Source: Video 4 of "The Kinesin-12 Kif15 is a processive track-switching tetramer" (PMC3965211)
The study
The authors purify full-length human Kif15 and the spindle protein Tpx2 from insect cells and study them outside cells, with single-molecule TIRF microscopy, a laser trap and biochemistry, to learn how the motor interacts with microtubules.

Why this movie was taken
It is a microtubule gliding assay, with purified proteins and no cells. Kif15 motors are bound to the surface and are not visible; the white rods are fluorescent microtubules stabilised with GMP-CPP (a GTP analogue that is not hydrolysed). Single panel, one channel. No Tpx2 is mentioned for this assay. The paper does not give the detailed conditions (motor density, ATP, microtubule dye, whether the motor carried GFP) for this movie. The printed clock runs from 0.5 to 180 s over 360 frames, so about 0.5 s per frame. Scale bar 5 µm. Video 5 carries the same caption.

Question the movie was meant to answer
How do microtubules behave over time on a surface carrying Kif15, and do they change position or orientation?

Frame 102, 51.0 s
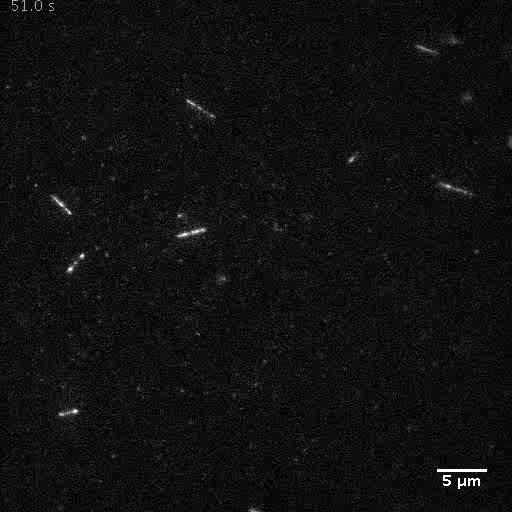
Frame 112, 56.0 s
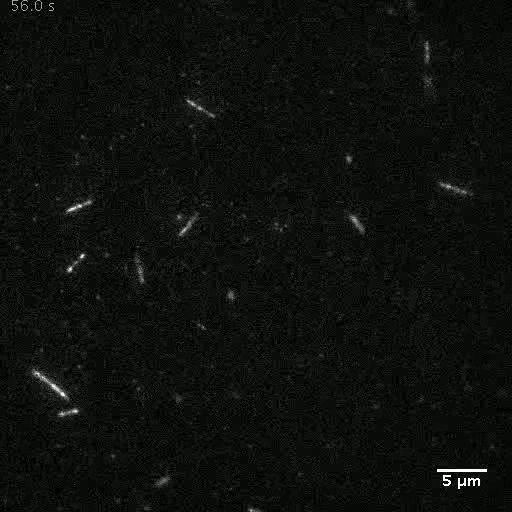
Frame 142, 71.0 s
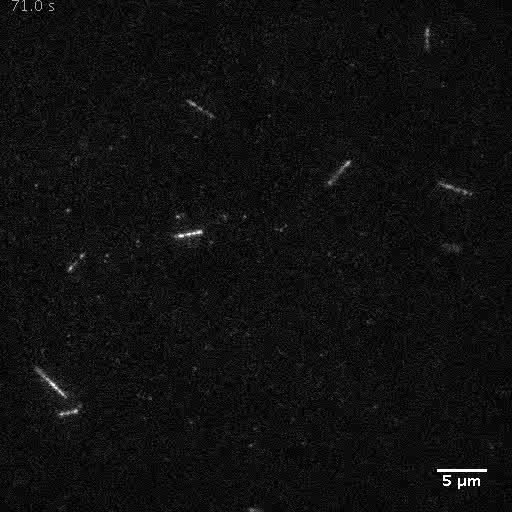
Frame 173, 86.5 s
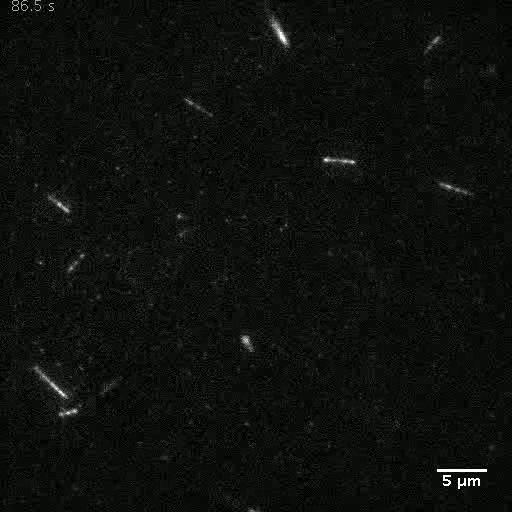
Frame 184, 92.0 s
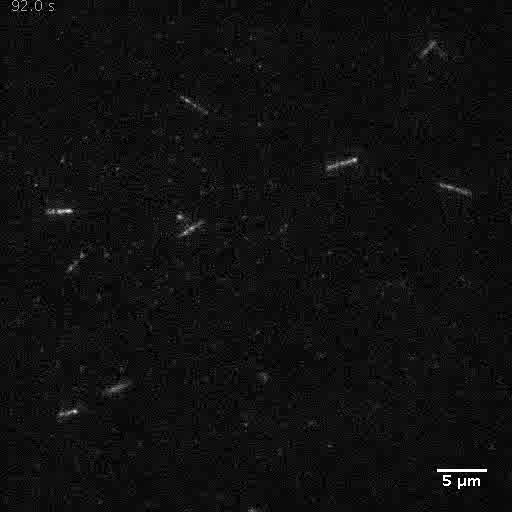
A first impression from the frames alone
The fastest slides are too long for the single diffusion rate in the summary, so the contact may switch between tight and loose states. Seen: this filament slides about 2.2 µm in 3 s (48-51 s) and about 2 µm in 2 s (173.5-175.5 s), yet stays locked for about 18 s (96-114.5 s). My summary gave a mean squared slide of about 0.1 µm² per second, averaged over the three most mobile filaments. One constant diffusion rate of that size predicts a root-mean-square slide of only about 0.45 µm in 2 s and 0.55 µm in 3 s. The two fast slides are then roughly four times the expected spread, which is hard to get by chance in three minutes. Inference: the sliding is intermittent. Kif15 could alternate between a strongly bound or stepping state and a weakly bound, freely sliding state, or some fast runs could be driven. My summary's plain diffusion reading is probably too simple. Caution: the rate came from three filaments, and a lifted tip can look like a slide.

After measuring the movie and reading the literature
Slides not too long, but oddly persistent
One microtubule pinned at a single point slides almost end to end; its largest slides are not too long for its own measured mobility, but they keep direction longer than simple diffusion allows, and its 18-second standstill stopped rotation as well as sliding, so it does not show one motor switching between loose and tight.

What fails first: one-rate diffusion does not fully describe this filament, and its cause cannot be tested here, because no motor-free or nucleotide control exists and the motors are invisible.

The filament is held at one immobile spot. All 221 of 360 full-length fits pass the same point to a median of 8 nm, while the filament swivels and slides almost from tip to tip. Both fast slides are real: about 2.03 µm in 3 s and 1.82 µm in 2 s, at full length in 11 of 12 frames. The lock, frames 194-231, is real.

The reader's argument from slide size fails. The rate borrowed from an average is too small for this filament, whose own mean squared slide is 0.46 µm² at 2 s and 0.61 at 3 s. With D of 0.12-0.20 µm²/s, maxima this large occur in 14-56% of simulated traces.

The reader's conclusion, that plain diffusion is too simple, holds for this filament on other grounds. Slides 1 s apart correlate at 0.26, which at most 0.2% of simulations reach. If the exposure was 0.2 s, mean-squared slides do not fit one rate well at all lags either. Angles in the same frames are uncorrelated, so frame averaging is unlikely. But this is 1 of 5 mobile filaments, chosen for its fast slides, and a sixth, nearly stuck filament gives 0.29 from alternating fit noise.

The proposed mechanism is not supported. Free steps are Gaussian, whereas simulated loose/tight switching every 2-5 s gave heavy tails, with 75-96% power. A hint for intermittency remains: squared steps correlate at 1.5 s (P 0.02, or about 0.06 as largest of four lags). Driven runs would have to go both ways and, in the fastest, beat the paper's maximum motor speed.

The lock froze rotation too: 0.5 deg per step against 13.5 near the ends at other times. I infer a second attachment. That alone need not stop sliding: all five other angle-frozen stretches in mobile filaments (one in Video 4, four in Video 5) kept sliding, and the only others that did not belong to one nearly stuck filament. So the lock also had a firm hold, by a motor or the glass, undecided. Its 18.5 s resembles the paper's 18.8 s tip dwell, one event only.

The paper reports discontinuous short movement and end pivoting in these videos, and the single-motor diffusion, runs and dwell. New here are measurements on one filament.

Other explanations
1. One motor alternating loose/tight every few seconds (reader). For: squared steps correlate at 1.5 s lag (0.249, P 0.02; P about 0.06 as the largest of four lags); the lock; longer stays in the 139 excluded frames are untested. Against: Gaussian free steps; fluctuation of step size between time windows is ordinary (P 0.25-0.28); loose/tight models rarely give the 1 s direction correlation (0-1%). About 15%; slower switching or a tight tip dwell is not excluded.
2. Driven runs (reader's alternative). For: persistence. Against: both directions; the fastest average 0.6-0.76 µm/s, above the paper's maximum motor speed of 0.55 µm/s; 1 of 5 mobile filaments. About 15%.
3. Tip dwell of one motor explains the lock. For: 18.5 s against a paper median of 18.8 s. Against: does not predict frozen rotation. About 15%.
4. Tilt artefact. Against: full length, fixed anchor. Under 3%.
5. Flow or drift. Against: no preferred lab direction of large steps. Under 5%; local eddies untested.
6. Fit or codec artefact behind the persistence. For: the nearly stuck right filament also gives 0.29 at 1 s lag, though with alternating signs (-0.54, 0.29, -0.21), which is fit noise and unlike this trace (0.20, 0.26, 0.11). Against: angles in the same frames are uncorrelated (0.00, 0.06). About 10%.
7. Chance plus selection: the filament was chosen for its fast slides. About 20%.

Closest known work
PMC3965211 (source, opened) is nearest: same movie; discontinuous movement, end pivoting, and diffusive/processive switching and tip dwell of single motors. Left as new: the measured motion of one filament through a fixed point, its 1 s persistence, and the joint freezing of slide and angle.
PMC5992172 (opened, passages): Ncd tails as slipping anchors between microtubules; surface-fixed Ncd glides steadily. Different motor and geometry.
PMC5216134 (opened, passages): tail-less KlpA diffuses on microtubules by MSD; motors, not microtubules, tracked.
PMC2662305 and PMC2746881: not in the open collection, so untested leads.
Ten searches found no other paper tracking microtubules on surface Kif15.

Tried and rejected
First tracking run returned nothing, replaced. My earlier reading that one-rate diffusion simply explains the trace is withdrawn: it explains the slide sizes only. My earlier reading that a second contact explains the stopped sliding is narrowed: most angle-frozen stretches of other mobile filaments kept sliding. D = 0.05 µm²/s, close to the reader's rate, fails all mean-squared slides. Motion blur explains the 0.5 s correlation (0.20; simulated 0.14-0.19) but not the 1 s one. End preference: 24.5% of unlocked full-length frames lie beyond 1.0 µm from centre against 22.5% if uniform, but most foreshortened gaps begin and end near a tip, so end time is undercounted.

